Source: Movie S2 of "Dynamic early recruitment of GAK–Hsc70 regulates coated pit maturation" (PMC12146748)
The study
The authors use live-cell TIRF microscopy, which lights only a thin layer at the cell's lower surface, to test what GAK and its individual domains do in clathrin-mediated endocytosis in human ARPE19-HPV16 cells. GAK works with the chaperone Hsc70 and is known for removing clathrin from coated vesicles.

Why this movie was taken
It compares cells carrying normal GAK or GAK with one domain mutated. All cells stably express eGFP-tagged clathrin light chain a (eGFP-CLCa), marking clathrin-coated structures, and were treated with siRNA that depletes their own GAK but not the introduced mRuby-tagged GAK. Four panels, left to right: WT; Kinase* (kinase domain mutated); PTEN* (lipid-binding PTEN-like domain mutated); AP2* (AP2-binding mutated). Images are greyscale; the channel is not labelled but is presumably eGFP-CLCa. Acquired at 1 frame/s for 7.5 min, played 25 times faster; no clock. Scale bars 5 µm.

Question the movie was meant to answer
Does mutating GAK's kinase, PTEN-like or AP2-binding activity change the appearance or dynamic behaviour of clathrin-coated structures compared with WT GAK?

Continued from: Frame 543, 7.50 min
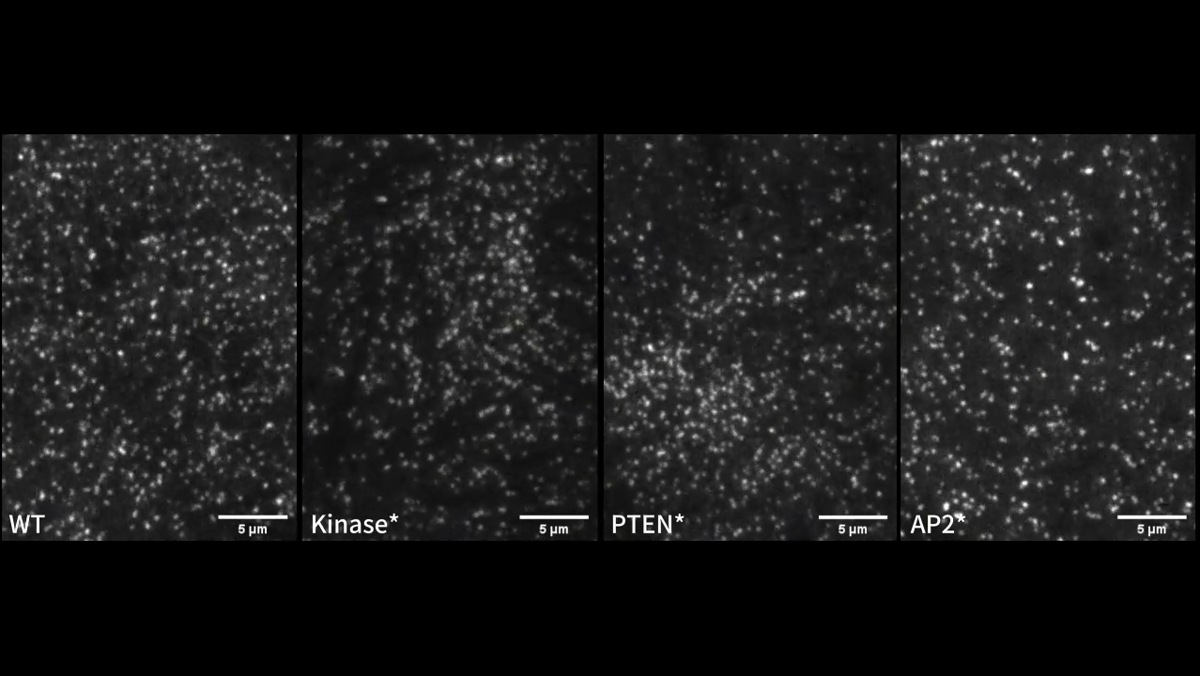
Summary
These epithelial cells continually assemble clathrin coats on the membrane facing the coverslip. AP2, cargo and PI(4,5)P2 recruit clathrin, pits are cut free, and GAK with Hsc70 then strips the clathrin for reuse. Within the first 22 s, coats appeared, brightened and vanished in all four cells, and this continued to 7.5 min without wholesale accumulation or depletion. Coat densities stayed within about 15% of their starting values, so assembly and loss were roughly balanced. The clathrin signal faded by 11–17% in every cell, probably from bleaching. The PTEN* and Kinase* cells kept dense coat regions while individual members changed; some PTEN* clusters brightened repeatedly, for example near 2.7 and 2.9 min. Many bright coats ended: a PTEN* core broke up near 3.65 min after about 80 s, a neighbour near 3.9–4.1 min after about 30 s, and a WT coat near 6.8 min after roughly 75 s. The sparser AP2* cell also kept turning coats over, losing a row near 4.4–4.6 min. Some sites, most of them in WT, stayed occupied for the whole movie. Each loss could be uncoating, vesicle departure or abortion.

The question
The movie answers partly. No mutation abolishes coat assembly or turnover. The study's Movie S1 shows what failure looks like: in a GAK-depleted cell without added GAK, coats are displayed about 2.4 times as bright as in WT, and the pattern is far more static. After about 60 s the clathrin pattern still correlates at 0.85 with itself there, against 0.62 in WT, 0.53 in Kinase*, 0.46 in PTEN* and 0.48 in AP2* (0.53 in control siRNA). By this measure none of the three mutants turns over more slowly than WT, so these GAK versions appear to rescue coat turnover. Movie S3 points to the clathrin-binding and J domains instead: those mutants have elongated coats (clathrin*) or sparse, faint ones with bars (J*).

Kinase* coats are similar in kind but about 16% dimmer than WT, and PTEN* coats match WT in brightness; both are more concentrated in one region, which could be ordinary variation. The AP2* cell differs most throughout: about 0.64 coats per µm² against 0.87 in WT, with typical brightness about 1.3 times WT. It also starts fewer new coats per area. That suggests fewer initiations and larger coats, but expression and adhesion could contribute. One cell per condition leaves subtler effects on initiation, maturation or lifetime unresolved.

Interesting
The PTEN* patch outlasts its coats, and nearby sites brighten repeatedly. This could reflect endocytic hotspots rich in AP2, lipid or cargo, as on the adherent surface of other cells (PMC2731173), or simply close membrane contact. I am confident of patch persistence, less so of site reuse. Track coats against randomised positions while imaging AP2, PI(4,5)P2 and a plain membrane marker.

Coats form rows, arcs and rings in the Kinase* and PTEN* cells. Actin or adhesions may restrict assembly, or rings may border flat lattices. The alignments are visible, but some could arise by chance. Test with spatial statistics, labelled actin and adhesions, and correlative electron microscopy.

Some bright sites persist for a minute or more and then lose clathrin, and a few, mostly in WT, last all 7.5 min. In other cells pits average about a minute and flat plaques over four (PMC2731173), so these could be slow pits, successive pits at one site, or plaques. I am confident that such sites persist with normal GAK, but unsure of their identity. Imaging dynamin, GAK and pH-sensitive cargo together would separate scission from uncoating without scission.

